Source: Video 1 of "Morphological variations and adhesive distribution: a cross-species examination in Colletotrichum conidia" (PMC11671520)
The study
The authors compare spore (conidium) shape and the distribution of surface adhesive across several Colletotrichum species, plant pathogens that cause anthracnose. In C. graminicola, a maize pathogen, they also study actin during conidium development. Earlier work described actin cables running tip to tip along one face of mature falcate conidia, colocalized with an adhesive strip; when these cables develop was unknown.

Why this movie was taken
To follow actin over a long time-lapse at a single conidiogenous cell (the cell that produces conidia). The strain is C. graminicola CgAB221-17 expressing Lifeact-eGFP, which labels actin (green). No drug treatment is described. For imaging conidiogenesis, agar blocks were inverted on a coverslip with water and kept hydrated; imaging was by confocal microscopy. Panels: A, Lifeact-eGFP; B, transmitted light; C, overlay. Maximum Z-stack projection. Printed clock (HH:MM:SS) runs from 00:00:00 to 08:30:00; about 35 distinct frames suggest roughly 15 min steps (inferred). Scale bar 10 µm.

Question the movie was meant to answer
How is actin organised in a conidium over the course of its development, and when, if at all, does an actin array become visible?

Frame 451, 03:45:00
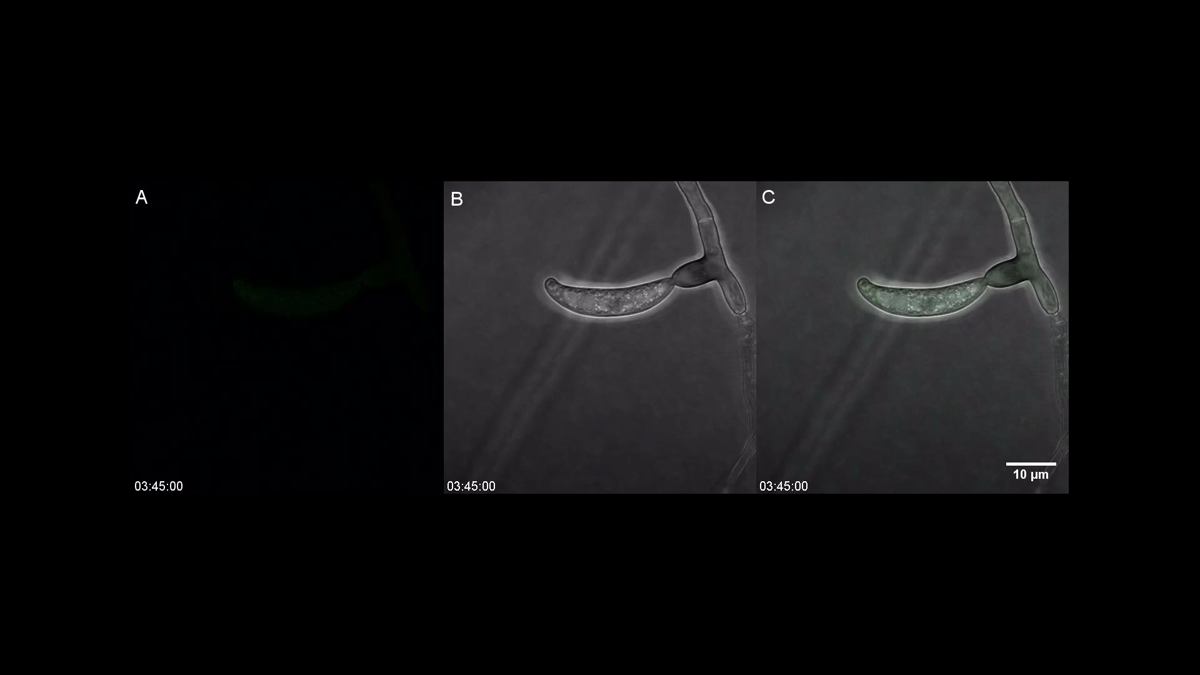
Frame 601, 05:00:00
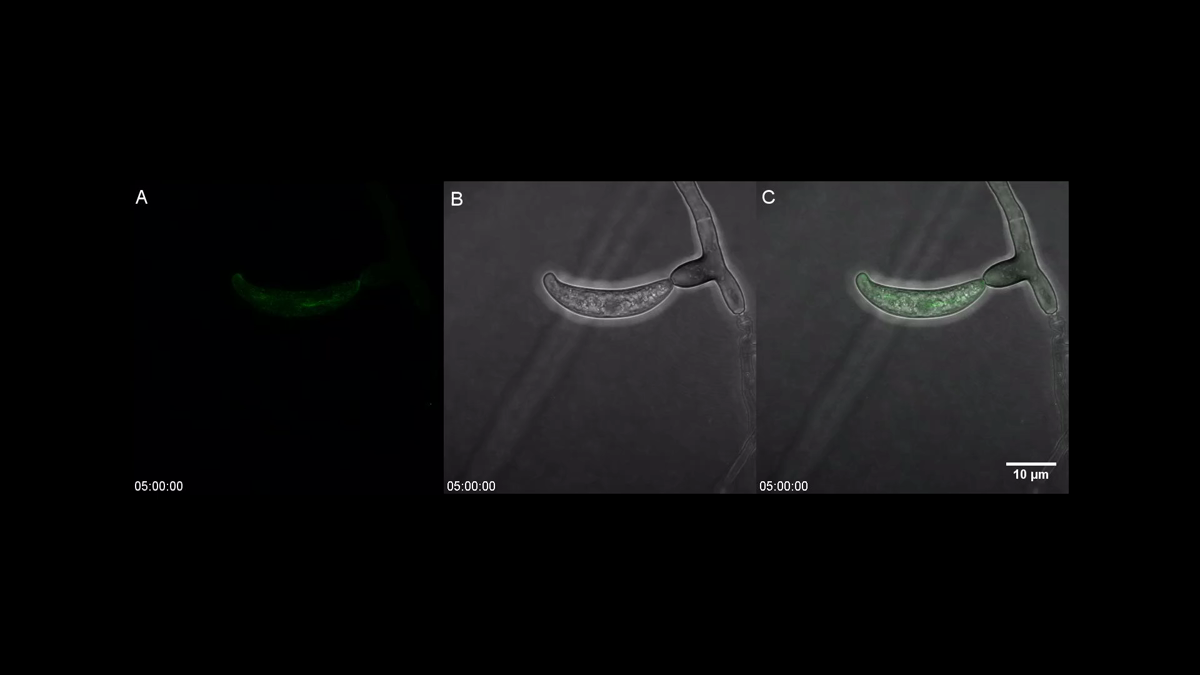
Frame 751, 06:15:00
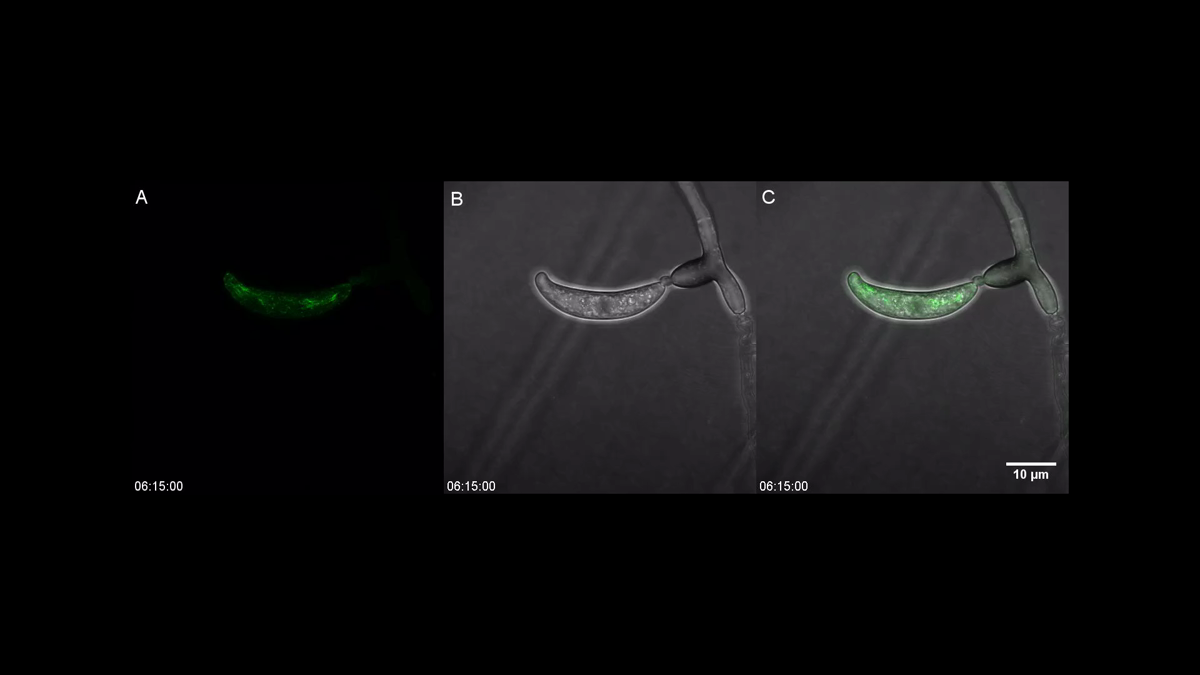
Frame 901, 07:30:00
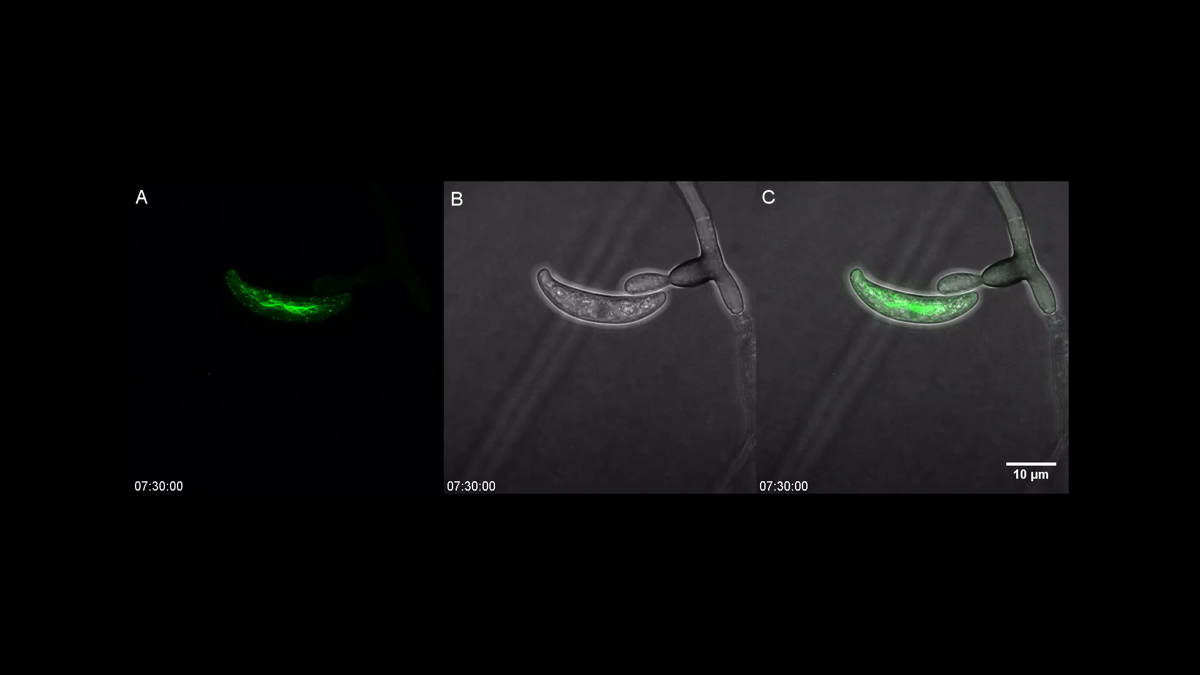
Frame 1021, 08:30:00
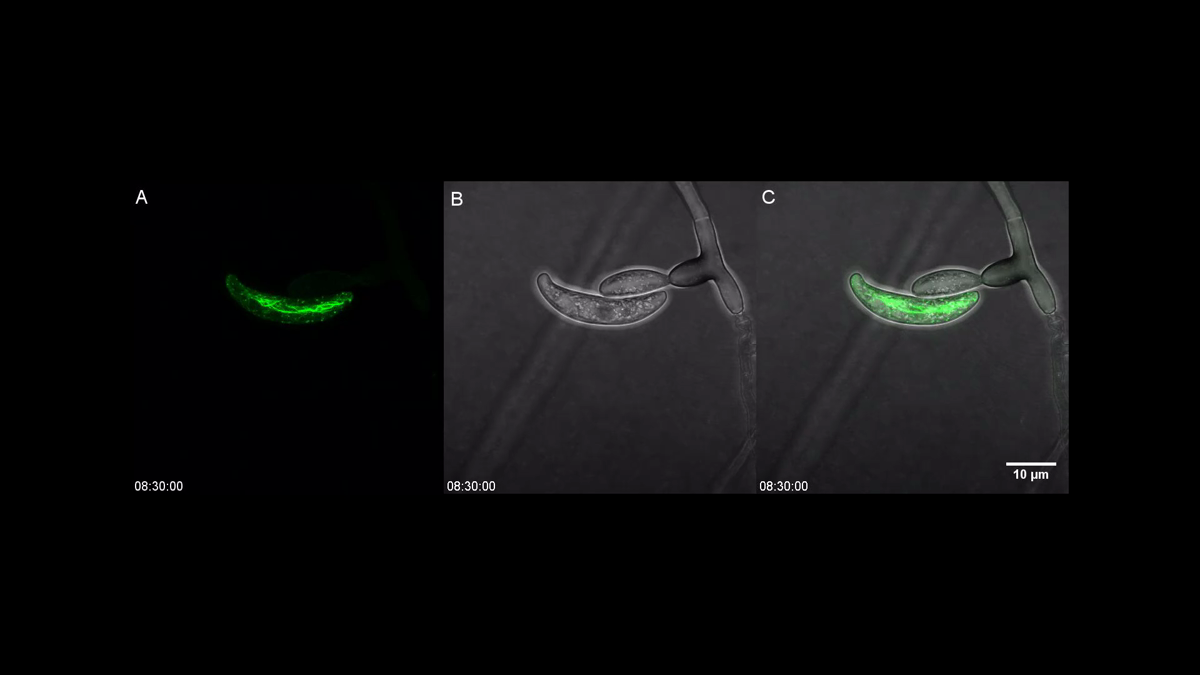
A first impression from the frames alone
The granule-free mid-spore body is a recurring site of Lifeact gathering before the cable array forms. Frames: the first clear patch of brightening, at 04:15, lies at the mid-spore body. Signal returns there at 05:30, as a band at 05:45, a compact knot at 06:00 and a star-like knot with short filaments at 06:45. At 07:00 the first lasting cables part around or over it like an eye. Between these times (06:15, 06:30) the body is relatively empty and streaks lie to either side. The notes describe the crossings but not a repeated return to one organelle. Established: falcate Colletotrichum conidia are usually described as having a single nucleus, and actin can associate with nuclei in many cells. Inference: the body may be the nucleus, and filaments may be seeded or captured near it and then sorted into longitudinal cables, rather than growing only from the two tips. Chance overlap in the projection, or cables squeezed past a bulky organelle, could look the same.

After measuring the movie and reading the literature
Mid-spore actin knots: real, not clearly organelle-linked
In one filmed spore of a maize fungus, actin clusters came and went before the long cables formed, and only 3 of 18 lay on the round body in the middle, about what chance would give.

The tests that would decide the claim could not be run: there is no nuclear marker, no Z plane, no second Lifeact movie and no sampling faster than 15 min. The test that could be run, whether clusters prefer the mid-spore body, mostly came out against it.

The spore of this maize pathogen ends up with actin cables along one face. The first reader proposed that Lifeact first returns repeatedly to a smooth mid-spore body, perhaps the nucleus. This is one spore, so nothing below is claimed for conidia in general.

A darker, smoother body is visible near mid-spore. Automatic detection needed restriction to the middle in six early images, because the dark tip competes. Actin clusters are also real: they are stable within each hold and present in 11 of 11 images from 04:15 to 06:45, with two separate clusters in 7 of 11.

Their link to the body is weak. Of 18 clusters, 3 lie within 1.6 um of its centre, where an even spread predicts 3.2, and 7 lie within 2.6 um, where it predicts 5.1. Eight of 11 images have a cluster elsewhere. The 06:00 and 06:45 knots are the convincing cases, at 1.45 and 1.90 times the spore average, but at 06:15 the body falls to 0.67. The 04:15 patch is 2.2 um to one side and persists at 04:30, so it is not a separate return. Of six shift tests, one gives p=0.015 and five give 0.087-0.21. On the other side, the site with the highest time-averaged signal is within 7 px of the body. Because the body stays at the middle, that cannot be told from a midpoint or thickness effect.

At 07:00 filaments part around the body. Bending round a bulky obstacle would look the same as attachment. A nucleus is plausible, since blocked C. gloeosporioides spores keep a single nucleus, but its identity here is untested. A brief pre-septal tangle, as in Neurospora, is possible though no septum follows.

The paper prints the 06:00 knot in Figure 3 without comment and describes patches, then an array after detachment. Its video legend dates first array formation to about 05:00.

What remains is modest: in one spore, clusters at several sites precede the stable-looking cables, including in all five images from 04:15 to 05:15, before the spore visibly shifts away at 05:30. Rearrangement is not confined to this phase, as successive images also correlate poorly after 07:45. I put organelle seeding at 12%.

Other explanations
1. Organelle, perhaps the nucleus, seeds or captures filaments: about 13%. For: 06:00 and 06:45; edge patches at 04:15, 05:00, 05:15 and 05:30; best average site. Against: 3 of 18 on the body, empty at 06:15, restricted tests p=0.087-0.21. No marker, no Z planes.
2. Mid-spore bias from geometry and maximum projection: about 17%. For: broad hump in the mean profile, body always at the middle, so the two cannot be separated. Against: body/mean is only 1.05-1.06 at 03:45-04:00, so thickness alone does not make the knots.
3. Transient pre-septal tangle: about 5%. For: Neurospora makes a cortical tangle that can abort. Against: no septum seen by 08:30 and these spores are not germinating.
4. Display, registration or label artefact: about 5%. Against: stable within holds, displayed maximum below 255 through 07:45. Lifeact effects on actin are not excluded.

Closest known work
Nearest opened: PMC11671520 (source), same spore and array; it leaves undescribed the cluster positions before the array.
PMC4011870 (opened): Lifeact tangle before septation in Neurospora. Same: transient cable tangle. Differs: hypha, cortical, condenses to a ring in about 7 min.
PMC2276476 (opened in passages): C. gloeosporioides spores blocked from dividing keep one nucleus; divided spores are septate. Differs: the passages read show no actin in developing conidia; different species.
PMC4860496 (opened in passages): Aspergillus hyphal actin cables attributed to apical formin; Lifeact cables less dynamic than tropomyosin ones.
PMC12868199, PMC4728353 (not opened, abstracts): animal perinuclear actin or formin.
Vasselli et al. 2022, on the mature array, did not appear in the searches.
Left as possibly new: multi-site clusters before the array in one spore; not a nuclear link.

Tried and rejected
Checks used a wrong crop and show only background. A 13 px scale-bar reading was a wrong crop; 50 px is correct. Compression change within holds and panel misalignment were tested and rejected. At-body preference was tested with three measures and two null models; 1 of 6 tests is below 0.05. None models serial dependence. Not possible here: nuclear or vacuole marker, separate Z planes, faster sampling, a second spore with Lifeact, separating organelle from midpoint.

